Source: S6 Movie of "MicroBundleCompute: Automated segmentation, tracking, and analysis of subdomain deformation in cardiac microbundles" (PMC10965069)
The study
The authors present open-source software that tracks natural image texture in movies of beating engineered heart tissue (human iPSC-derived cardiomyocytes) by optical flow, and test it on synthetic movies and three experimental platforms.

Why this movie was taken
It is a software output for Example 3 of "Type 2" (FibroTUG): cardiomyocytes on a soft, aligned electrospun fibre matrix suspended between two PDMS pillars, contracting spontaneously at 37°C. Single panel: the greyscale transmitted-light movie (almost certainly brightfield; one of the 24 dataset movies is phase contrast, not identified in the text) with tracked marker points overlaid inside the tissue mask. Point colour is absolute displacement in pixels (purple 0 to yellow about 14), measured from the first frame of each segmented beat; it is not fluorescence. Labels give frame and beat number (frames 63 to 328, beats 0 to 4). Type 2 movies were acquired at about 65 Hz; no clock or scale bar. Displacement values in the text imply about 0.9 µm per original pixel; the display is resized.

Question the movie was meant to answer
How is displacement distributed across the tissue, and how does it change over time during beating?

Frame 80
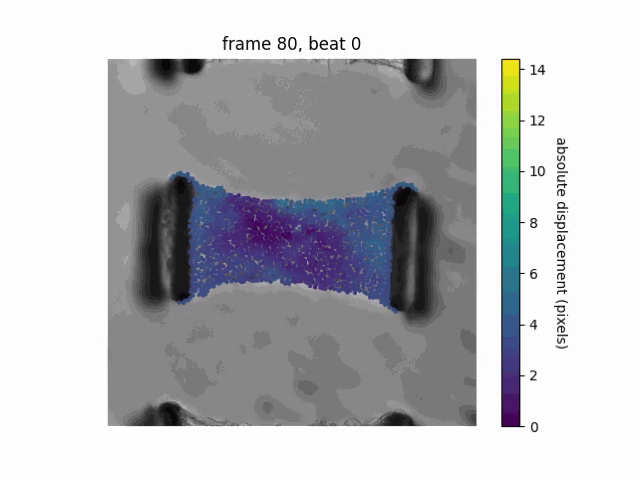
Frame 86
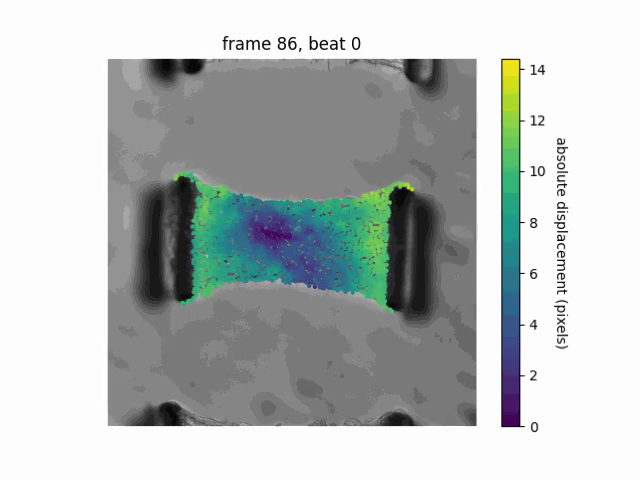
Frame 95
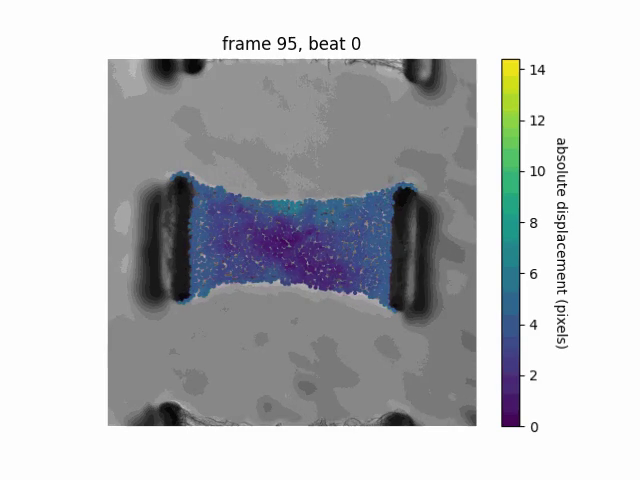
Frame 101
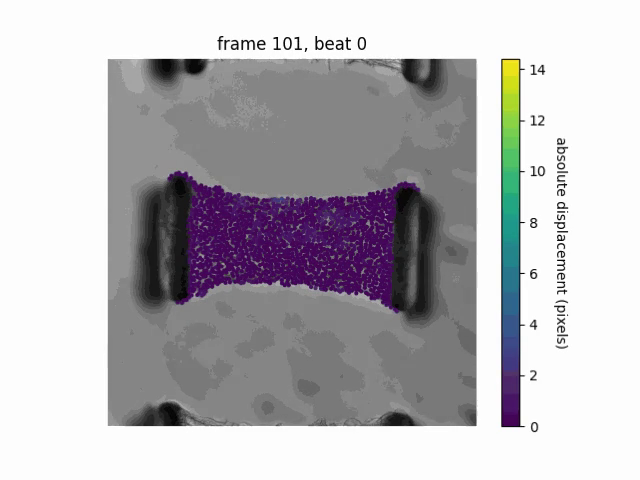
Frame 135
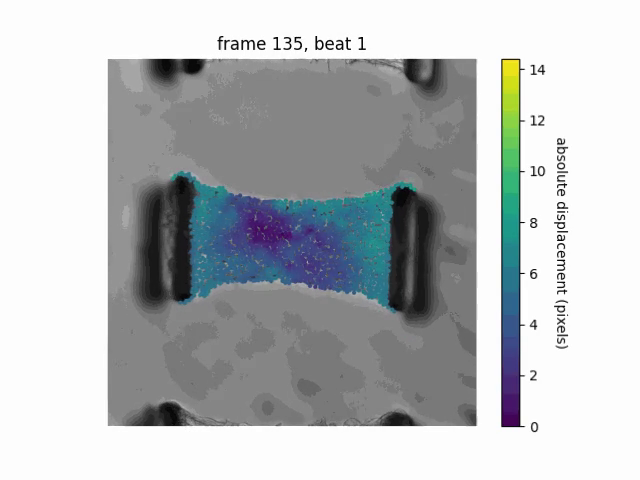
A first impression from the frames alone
One edge region leads early contraction and releases late in all five beats. Seen: the mid-upper edge moves as much as or more than the ends early in the rise (clock 80, 135, 187, 241, 294). It stays ahead of them late in relaxation (clock 95, 149, 309). The notes put the edge 1-2 µm further inward on the fall than on the rise at matched shortening. Strain from the same recording shows one segment beneath it stretched about 2% at first, and the next segment releasing about 45 ms late. Established knowledge: conduction at centimetres per second or faster would cross a tissue of a few hundred µm within about one frame. Inference: a lag of several frames is therefore more likely a local difference in action potential or calcium duration, myosin kinetics, load or viscoelasticity than wave delay. Being stretched early by neighbours could itself alter how long that segment contracts. The opposite free edge does not lag in this way, so weak recoil at free edges in general explains it less well.

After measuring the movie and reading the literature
Heart-tissue edge springs back late every beat
In one strip of lab-grown human heart tissue, part of one free edge stayed pulled in about 1 to 2 micrometres further during relaxation than at the same stage of contraction in all five beats, next to a small patch that was the last to let go; why that patch is late was not tested.

What counts against a strong claim comes first. All five beats are from one tissue, and cause was not testable: no voltage, calcium, force or passive-stretch data. The 50 ms late release of one segment (A5), clear in the published strain in 5/5 beats, vanishes at half-height in one of my retracks (0/5).

The edge behaviour itself is firm. At equal end shortening, the upper-middle edge is 0.62 px and the upper-left edge 1.91 px further displaced on the fall than on the rise in 5/5 beats; the lower-middle edge and centre go the other way. The software leaves an unrecovered residue under this edge, so I retracked the visible texture directly against rest. The loop was there in 5/5 beats, about 0.9-1.6 um by the spline fit and up to 1.9 um by a window tracker in 2/2 beats, and closed near rest. The residue is mostly tracker slip; the loop is not.

Leading early is less special than first written, because the lower-middle edge also saturates early. Late release is what singles out the upper left and middle.

Beneath, timing is uneven, but methods agree only in part. Near the end of relaxation A5 and B5 hold more shortening than any of the other 18 segments in 5/5 beats, in line with the published strain. A4 is stretched early in 5/5 beats by two methods but not by the coarser third. Published strain has A5 starting late; the window tracker has it already shortened 2.0-2.6% early in 5/5 beats. Longer local activity, a weak or late-activated patch, and a local recoil defect therefore all remain possible. The largest edge loop lies to the left of A5/B5, so that this patch holds the edge in is inference. Normal conduction is too fast to explain tens of milliseconds across about 35 um.

In the one other tissue opened (Example 5), edges loop with either sign and one segment is stretched before it shortens and relaxes late. I claim nothing beyond these two.

The source paper plots the strain curves of this example in Fig S2_2 and Fig 6b, says they reveal temporal synchrony and tells reviewers this means whether regions lag. A later paper from the group measures such asynchrony across hundreds of tissues. What is left as new is the located edge loop: real, but a small instance of known regional dyssynchrony.

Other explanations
Causes overlap, so figures do not sum to one.
1) Locally longer activity or slower relaxation, about 35%. For: A5 starts with or before others yet releases last (5/5). Against: published strain has A5 starting late (5/5); no calcium data.
2) Weaker or later-activated patch pulled by neighbours, about 30%. For: A4 early stretch in 5/5 by two methods. Against: window tracker shows no stretch (0/5) and no late A5 onset. About 50 ms across about 35 um is too slow for normal conduction (established knowledge); local block not excluded.
3) Passive viscoelastic or local fibre/edge recoil, about 30%. For: same every beat; largest loop lies upper left, away from A5. Against: lower-middle edge and centre loop the other way, so not a uniform property. Needs myosin block plus passive stretch.
4) Tracking artefact: edge loop about 3% (two direct-reference trackers agree); exact segment timing about 40% (three methods disagree).
5) Out-of-plane motion, about 15%. The authors attribute Type 2 drift to visible out-of-plane motion. Not testable in one plane.

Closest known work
PMC13492994 (passages opened), nearest: same group, 808 fibroTUG movies; defines strain-peak asynchrony, time-warping distance and a synchrony index because strain peaks differ in time across one tissue. Same: platform, software, regional asynchrony. Left as new: a located free-edge loop at matched shortening.
PMC13574337 (passages opened): sarcomere tug-of-war with extension beyond rest in iPSC-cardiomyocytes, and cites weak sarcomeres stretched by strong neighbours. Differs: single sarcomeres, largely stochastic on soft gels; here about 35 um patches repeat beat to beat.
PMC11653763 (passages opened): fibroTUG platform contractility and calcium; no regional timing in passages read.
PMC10716988 (abstract opening only): uneven ventricular activation with rebound stretch; organ scale.
PMC12141862 (passages opened): coordination of contraction in iPSC cultures; no edge finding seen.

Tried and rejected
My earlier reading that A5's whole transient is shifted by 50 ms: withdrawn, since two retracks disagree on onset and half-fall. Blue residue as slow recoil: rejected, direct tracking returns near zero. Early lead as special to the upper edge: rejected. Half-time lags for the edge: replaced by matched-shortening loops. First spline fit returned zeros from a step fault; rerun. Spline strain near peak not used: it puts A5 at about -15% and A4 near -0.2 to -3%, unlike the published tracker. Unequal pillars: not seen in Fig S3_2.

